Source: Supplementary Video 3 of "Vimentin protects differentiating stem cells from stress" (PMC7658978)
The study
The authors use cultured mouse embryonic stem cells, with or without the intermediate filament protein vimentin, to ask what vimentin does during differentiation and protein folding stress, including what happens to misfolded proteins when cells divide.

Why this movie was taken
It follows live cells over time, through division, and is cited alongside similar movies of vimentin knockout cells. Cells were lentivirally infected to express an anti-vimentin chromobody tagged with RFP (red, labels vimentin) and Synphilin tagged with GFP (green, an aggregation-prone model protein). The legend mentions no knockout and no stress treatment; the main text cites the movie for differentiating mouse embryonic stem cells, but the legend itself does not name the cell type. Single panel, two colours merged, no nuclear marker listed. Frames are stated to be 10 min apart; no clock or scale bar is seen in the first and last frames. Identified from caption and file order; some other movies in the set use similar colours.

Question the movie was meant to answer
Where are vimentin and Synphilin in the cell over time, and how is each distributed between the daughter cells when a cell divides?

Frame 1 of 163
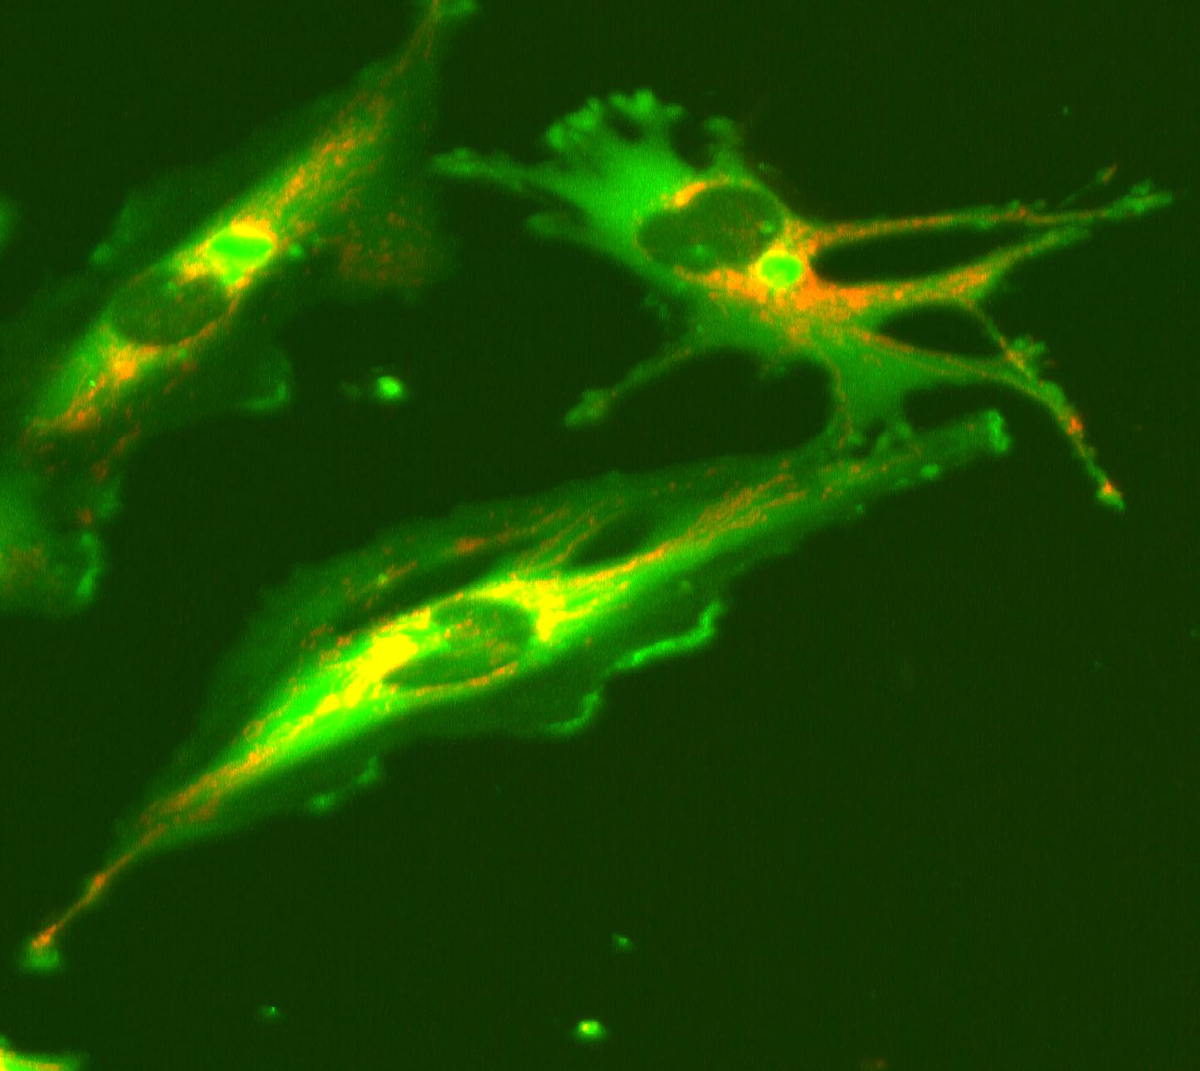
These are spread, migratory cells, probably differentiating mouse embryonic stem cells, and they carry two reporters. The RFP chromobody binds vimentin, the intermediate filament that bundles through the cytoplasm and around the nucleus. Synphilin-GFP is an aggregation-prone protein that exists as a soluble pool and as inclusions. In other cells, dynein carries misfolded protein along microtubules to the centrosome, where it collects as an aggresome caged by vimentin, and proteasomes and autophagy can be recruited there. The movie asks whether this pairing holds over time, and whether division shares the inclusion and the vimentin between daughters or gives them to one.

All three main cells are in interphase, each flattened with an intact nucleus that largely excludes Synphilin. In the branched cell and one elongated neighbour, Synphilin has already condensed into a single compact inclusion pressed against the nucleus, with vimentin concentrated around it, as expected for an aggresome, although no centrosome marker confirms this. Their remaining Synphilin is diffuse, filling the cytoplasm and ruffling edges. The third cell has dense vimentin and Synphilin overlapping at both ends of its nucleus, too bright to resolve a separate inclusion, but the nucleus is already notched on the side facing the brighter deposit. Vimentin bundles extend into the long processes of all three, while the thin lamellae hold little.

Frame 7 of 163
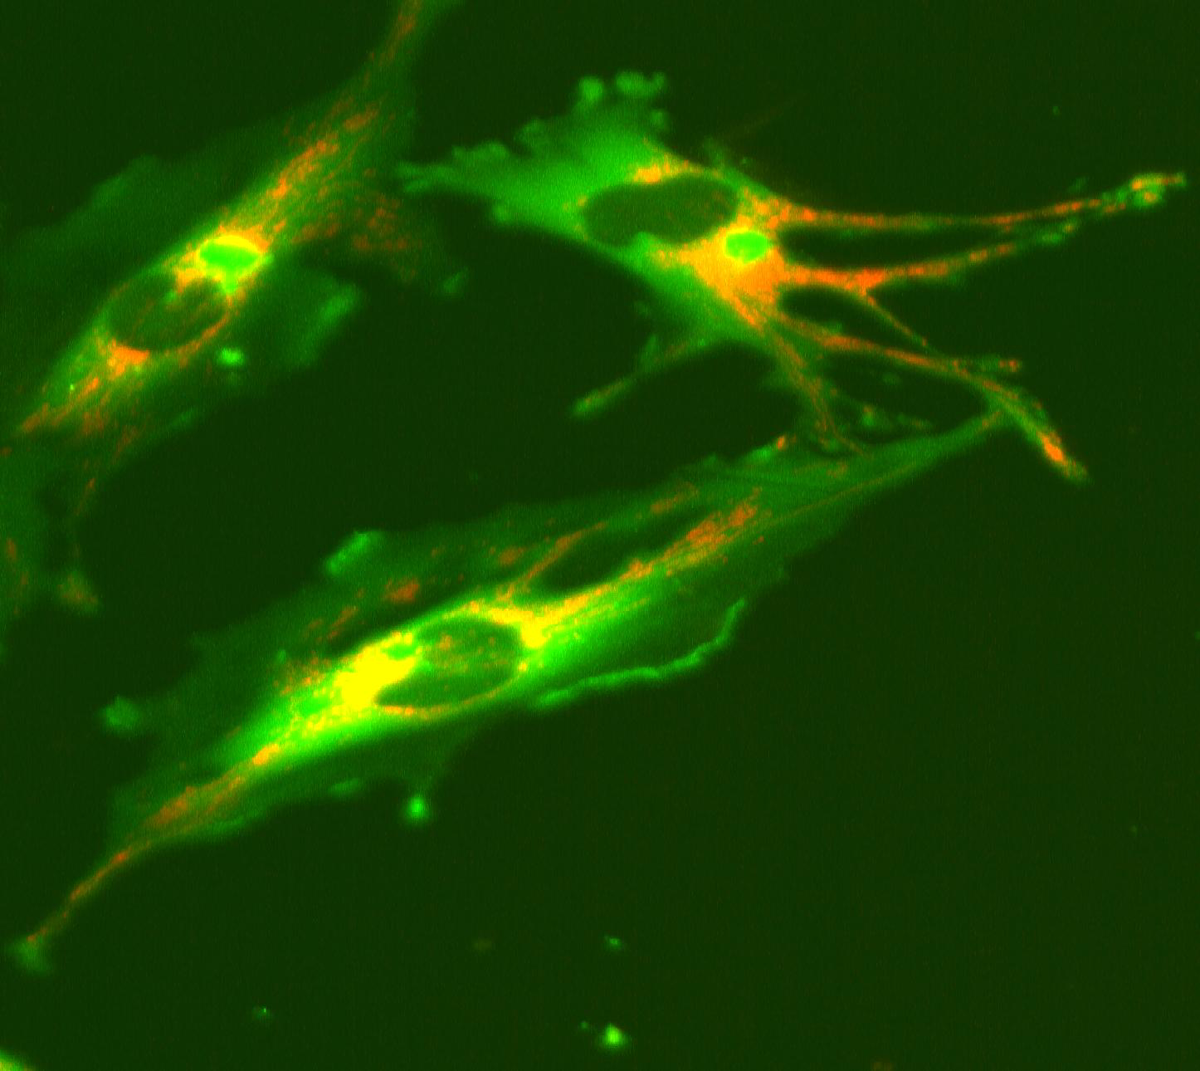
The branched cell is crawling, and its Synphilin inclusion travels with the nucleus instead of lagging behind. Over this hour its nucleus and inclusion shift together toward the broad ruffled front, and the inclusion remains a single compact body. This fits a shared anchorage, probably through the centrosome and vimentin network, though moving together does not prove attachment.

Behind them, the sheet reaching toward the lower neighbour withdraws into thin strands. Its diffuse Synphilin drains away while vimentin bundles persist, and vimentin becomes denser beside the inclusion. Existing filaments are probably being gathered as the rear narrows, although thickening of the cell would also brighten them.

The lower cell's ruffles form and disappear from frame to frame, consistent with actin-driven protrusion, while its vimentin core stays put. A Synphilin-bright particle outside the other elongated cell moves to its margin, perhaps a fragment being reeled in or captured. No cell has rounded up, so partitioning remains untested.

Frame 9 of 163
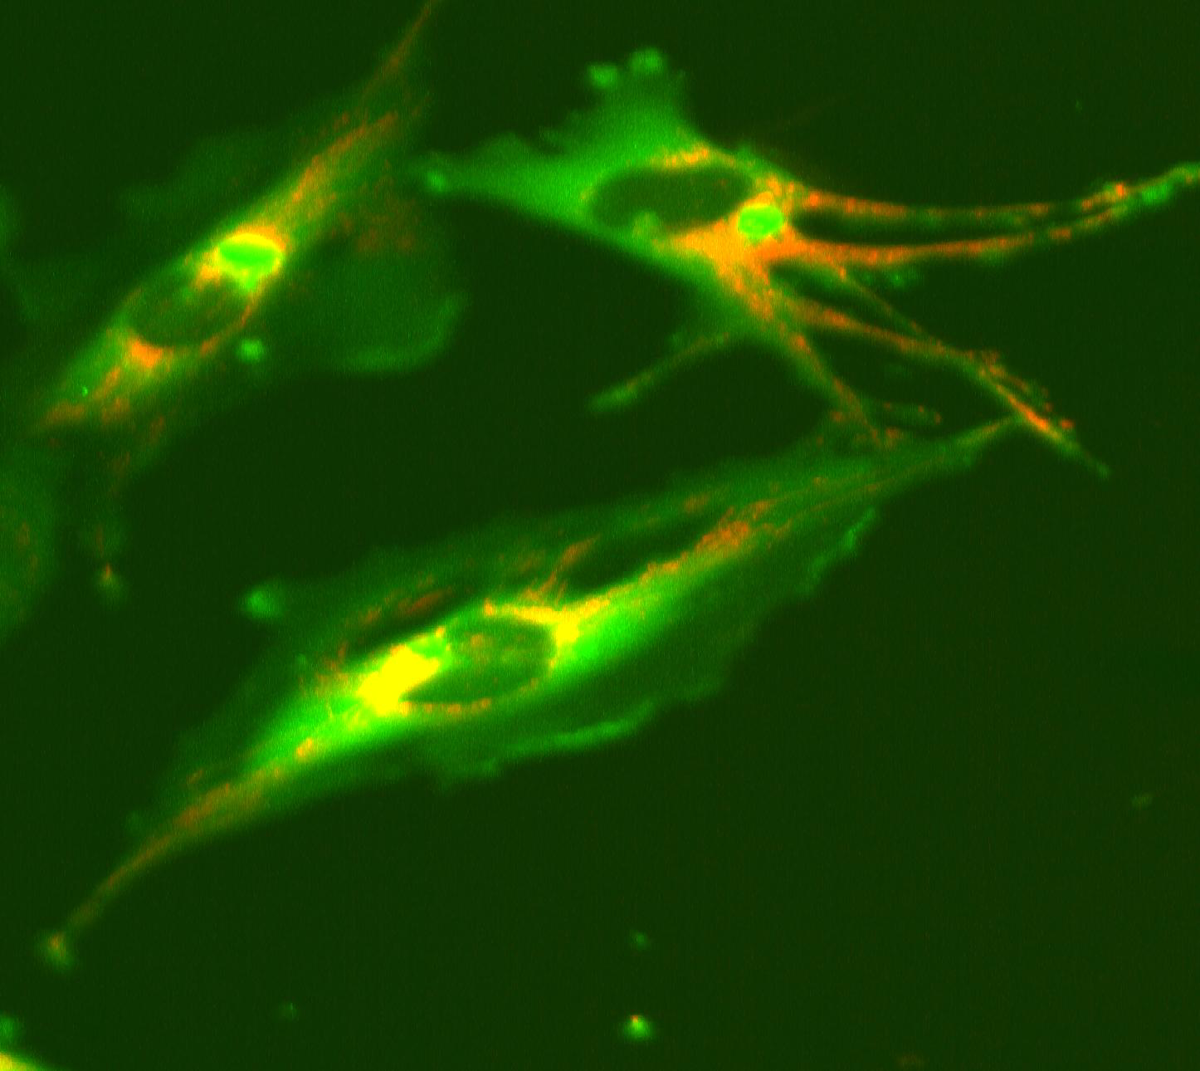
The three cells keep remodelling their edges while their vimentin cores and Synphilin deposits stay next to the nuclei. The elongated cell nearest the branched one pushes out a broad lamella, mostly in the first 10 minutes. Diffuse Synphilin enters it, but visible vimentin bundles stay behind, as expected if actin assembly drives the advance and filaments fill in later. Its inclusion holds its place, and the particle beside it moves no further inward, so continued reeling-in looks unlikely.

The branched cell still creeps forward with its inclusion behind the nucleus, while its trailing tips stay nearly fixed. The strands therefore probably remain adhered and are stretched as the body leaves. In the lowest of them, the vimentin-rich clump at the tip thins and shifts toward the body, leaving a fine Synphilin-containing end, which suggests filaments are pulled back before the membrane lets go.

The lower cell advances its free margin and absorbs a small protrusion there. All remain in interphase.

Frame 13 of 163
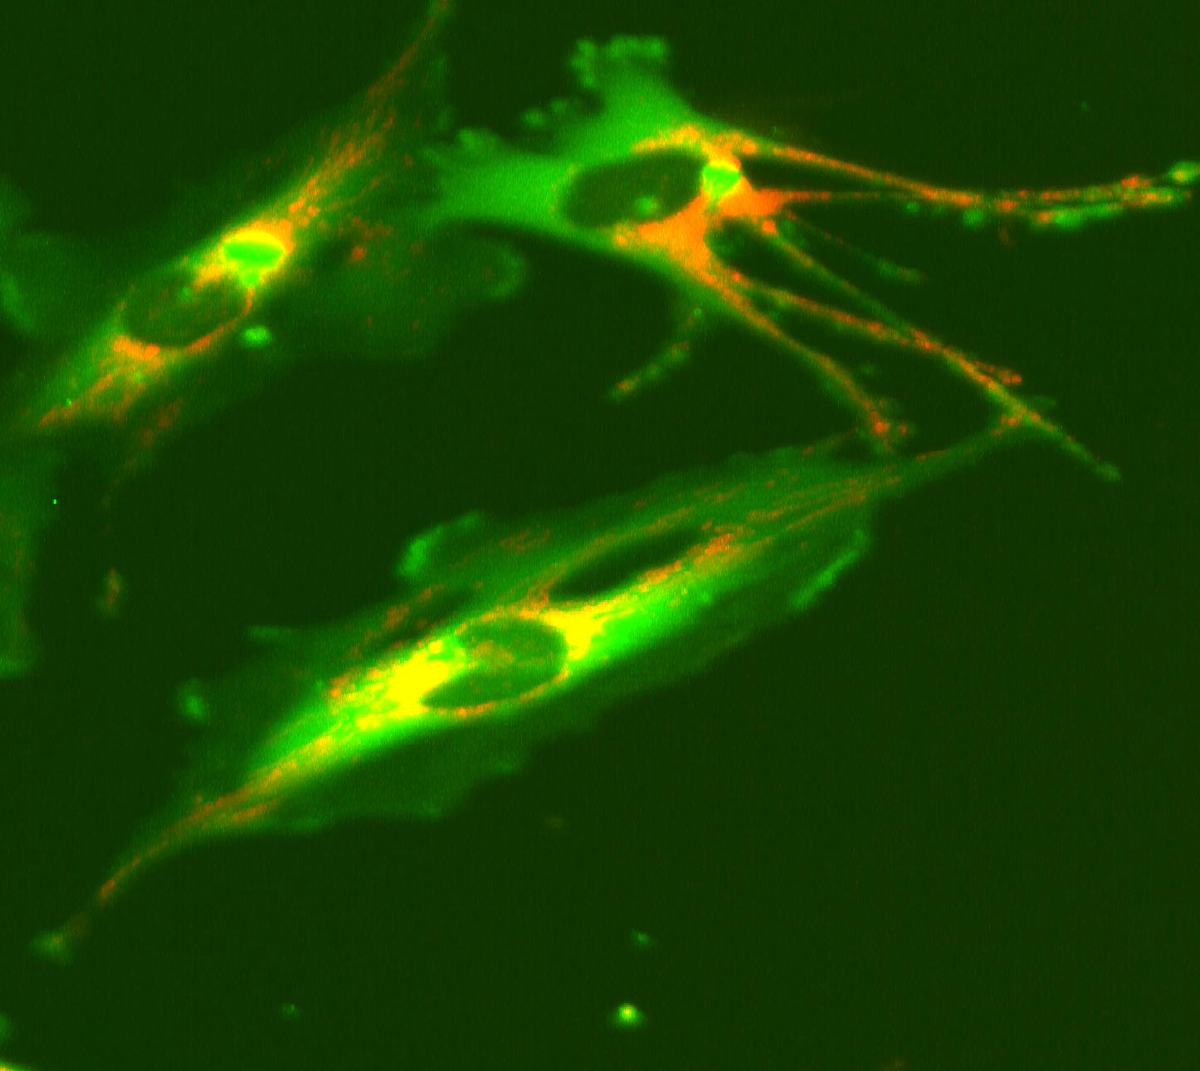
The branched cell keeps leaving its rear behind, and its Synphilin inclusion swings around the trailing end of the nucleus as the nucleus tilts and moves forward. The inclusion stays compact, so the anchorage seems flexible rather than rigid, perhaps shifting as pull from the rear strands changes. The two upper strands come together within 20 minutes. Vimentin in the lower one then shortens into a wedge beside the inclusion, leaving a thinner link, which supports filaments being drawn back before the membrane lets go. The unattached side process thins and becomes beaded. A small Synphilin body at the nuclear edge comes to overlap the nucleus, probably lying above or below it or in a fold.

In the lower cell, the dense perinuclear deposit loosens into streaks along the cell axis, so at least part of it was probably crowded filaments and cytoplasm rather than one solid inclusion. The upper elongated cell's lamella extends while its inclusion stays put. No cell rounds up.

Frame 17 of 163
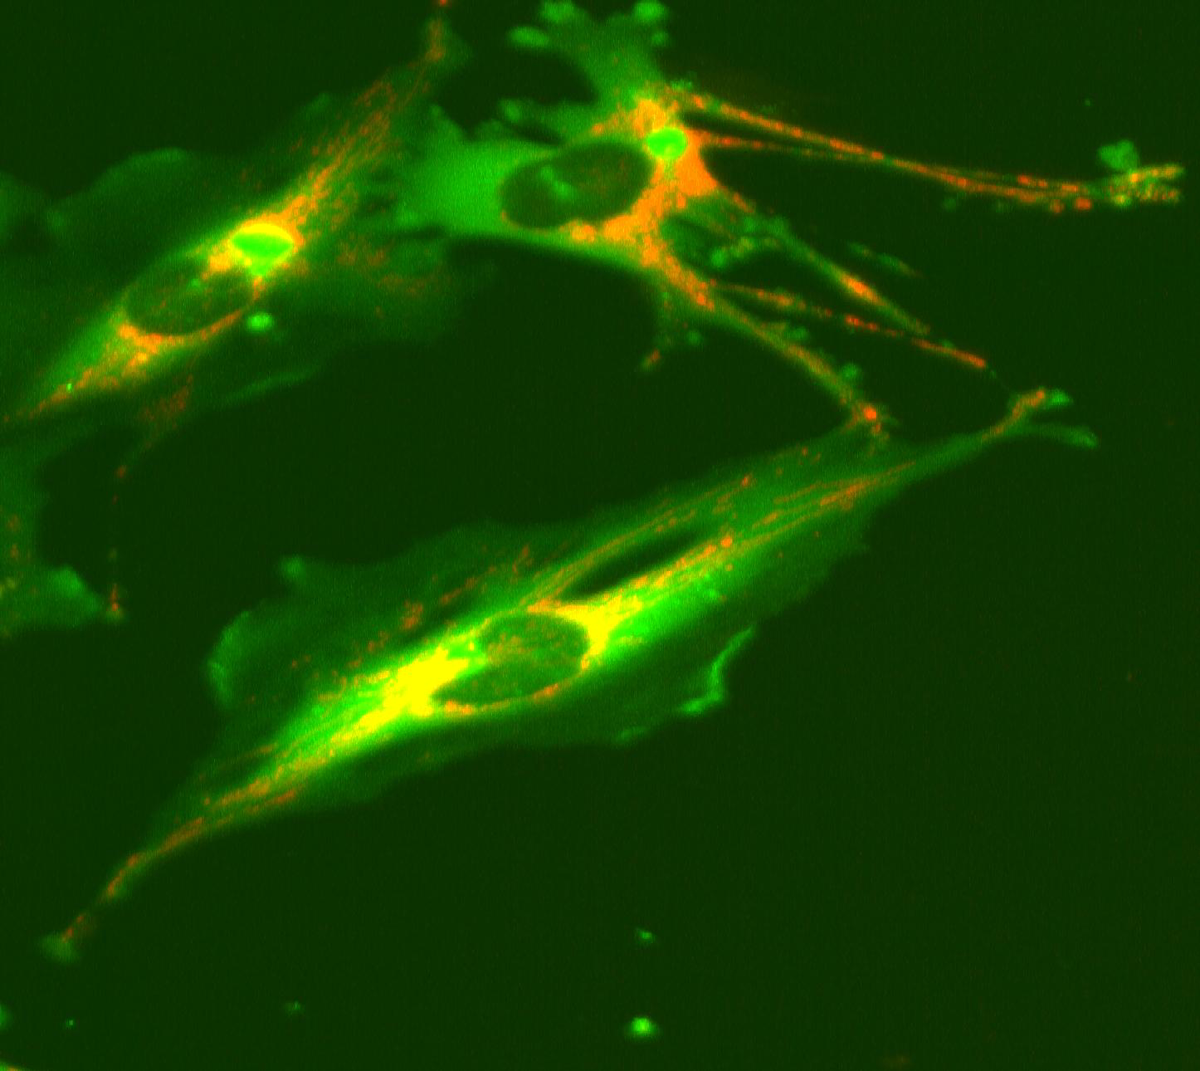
The branched cell begins to free its rear. Within the first 10 minutes its two middle strands lose their visible link to the lower neighbour's tip. One then shortens steadily, drawing its vimentin clump back, while the other's tip barely moves, so adhesions probably give way one at a time. The fine end seen earlier now sits on the neighbour's tip, so it either belonged to that cell or was left there. The side process shrinks to a stub, and Synphilin-filled beads and blebs gather near the strand bases, probably slack membrane and cytoplasm from withdrawal.

As the nucleus advances, the rear vimentin wedge merges into the perinuclear mass. The inclusion keeps pace, still compact, supporting flexible anchorage.

The upper elongated cell withdraws its lamella and spreads another on the opposite side, and the lower cell's ruffles shift along its margins. Both vimentin cores stay put, so edge turnover does not displace them. All remain in interphase.

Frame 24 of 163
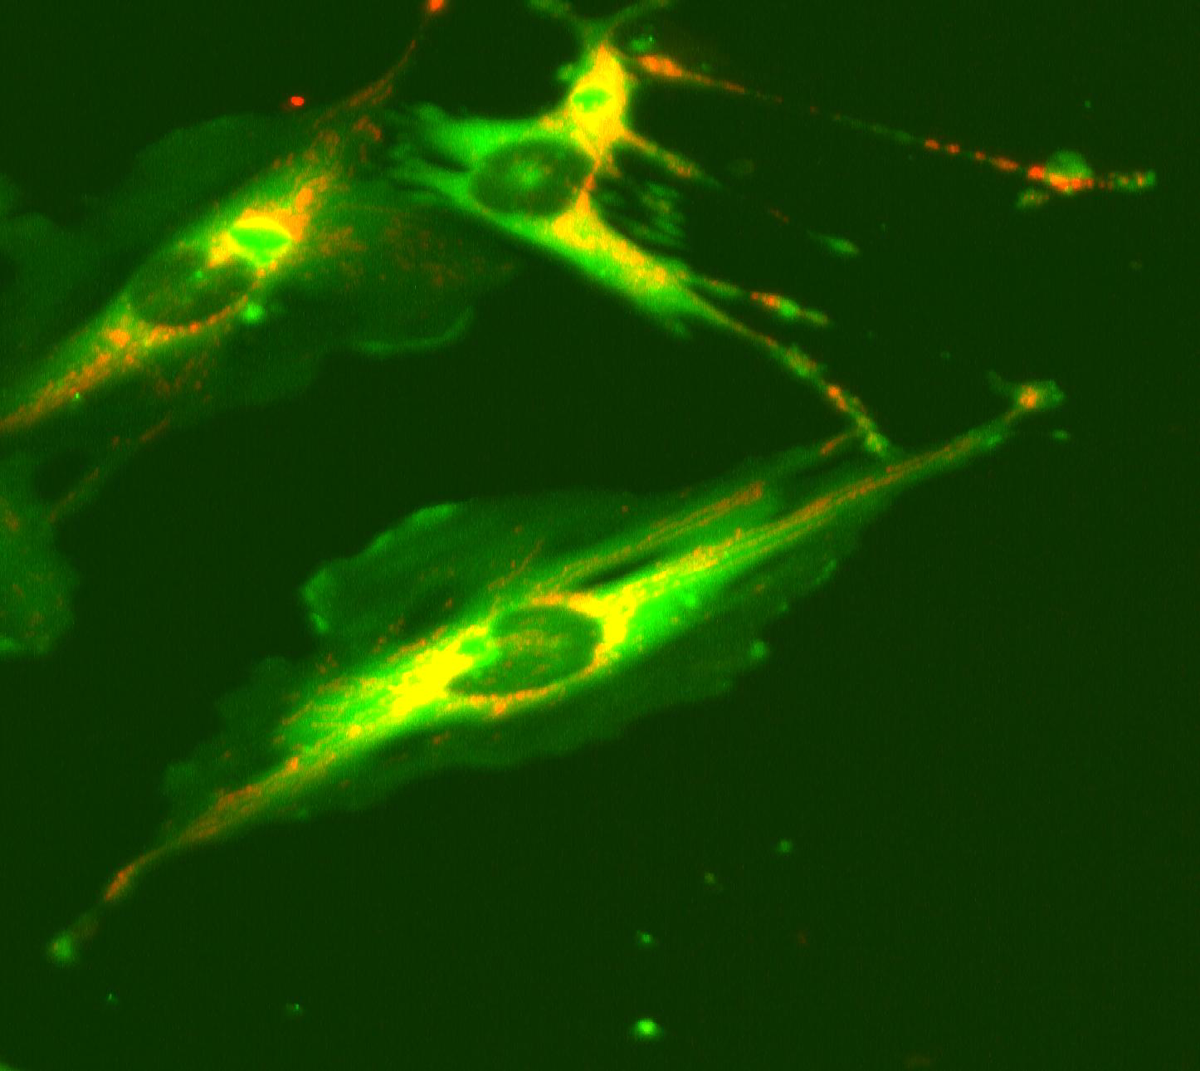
The branched cell stops advancing as a polarised migrant and contracts from several sides. Over the first hour, the broad front beside the upper elongated cell splits into fingers while the rear strands thin. In the last 10 minutes the body narrows sharply, and vimentin and Synphilin both brighten around the nucleus. Thickening probably explains much of that brightening. This could be early mitotic rounding or a stalled, repolarising cell, but the nucleus, now rounder, still excludes Synphilin, so its envelope appears intact.

The inclusion stays compact near the nuclear edge, within one of two vimentin-rich masses joined by a thin band along the nucleus. The upper strands merge, then thin and bead, leaving a vimentin-containing segment at the far tip. Filaments are therefore not always withdrawn before the membrane, as earlier strands suggested; some are probably stretched or broken and stranded. A middle strand also beads, then shortens.

Both elongated neighbours remodel their lamellae while their perinuclear vimentin stays put.

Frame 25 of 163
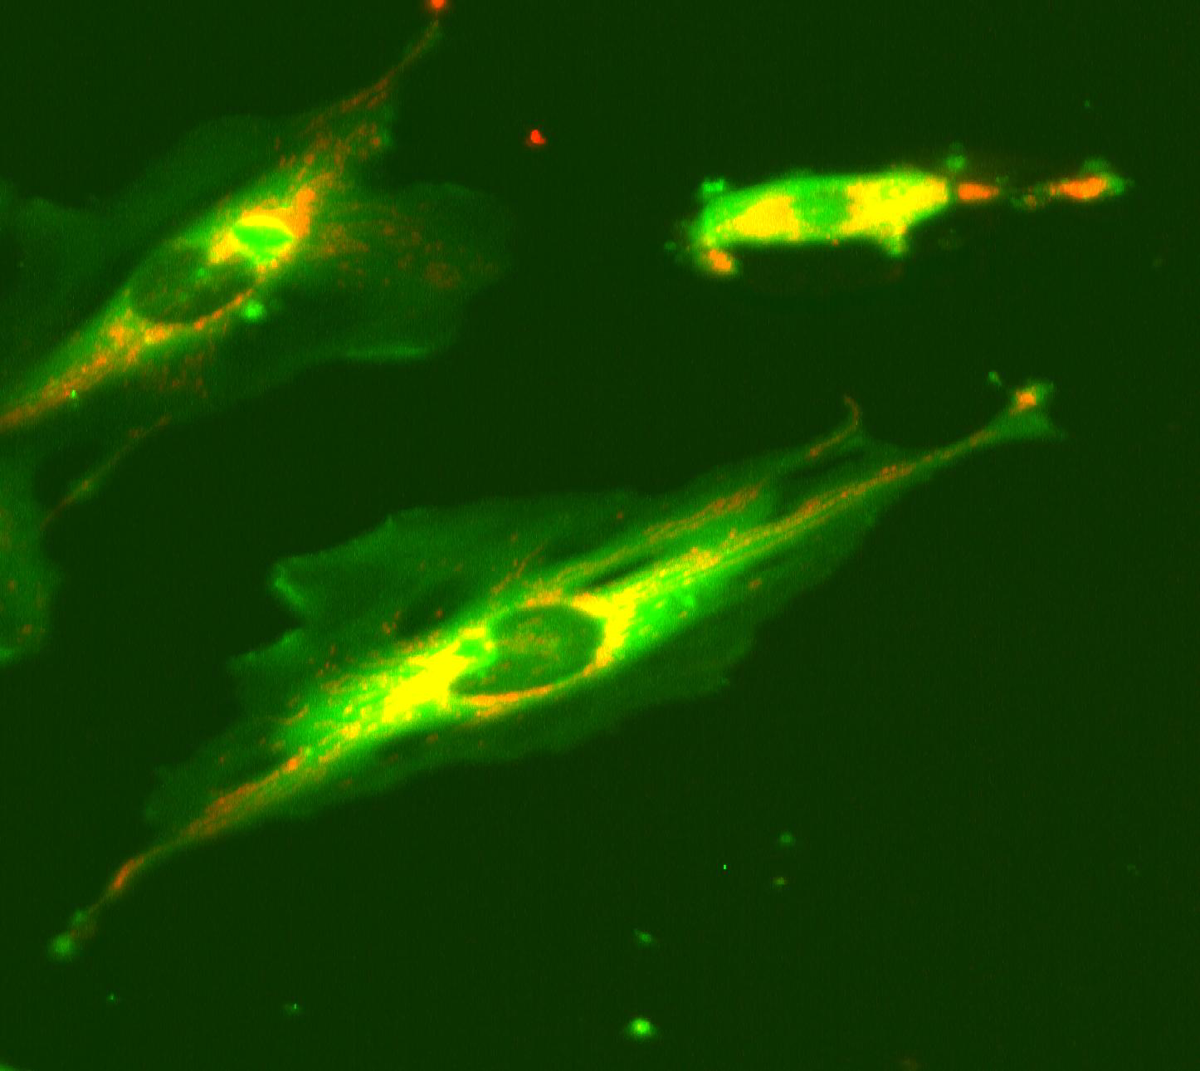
The branched cell loses most of its remaining adhesions within 10 minutes and collapses into a short, thick body. Its fingered front and the lower strands are gone from their old positions, and the body has moved away from the upper elongated cell toward its far upper tip. That last strand was probably still anchored, so contractile tension recoiled the cell toward it. Vimentin-rich segments remain in line with the body there, so filaments I called stranded may still have been connected.

Vimentin and Synphilin are now packed into two masses flanking a vimentin-poor middle, probably the squeezed nucleus. Synphilin signal there could be overlying cytoplasm or early envelope breakdown. Mitotic entry, simple detachment and injury all remain possible; two vimentin masses do not mean two daughters. In the mass nearer the last strand, Synphilin is brightest in one patch, on the side where the inclusion sat 10 minutes earlier, so the inclusion has probably been carried along intact.

The lower cell's fine vimentin process, where the strand ended, now hooks outward, perhaps deflected as the strand pulled free. Both neighbours' perinuclear deposits stay put.

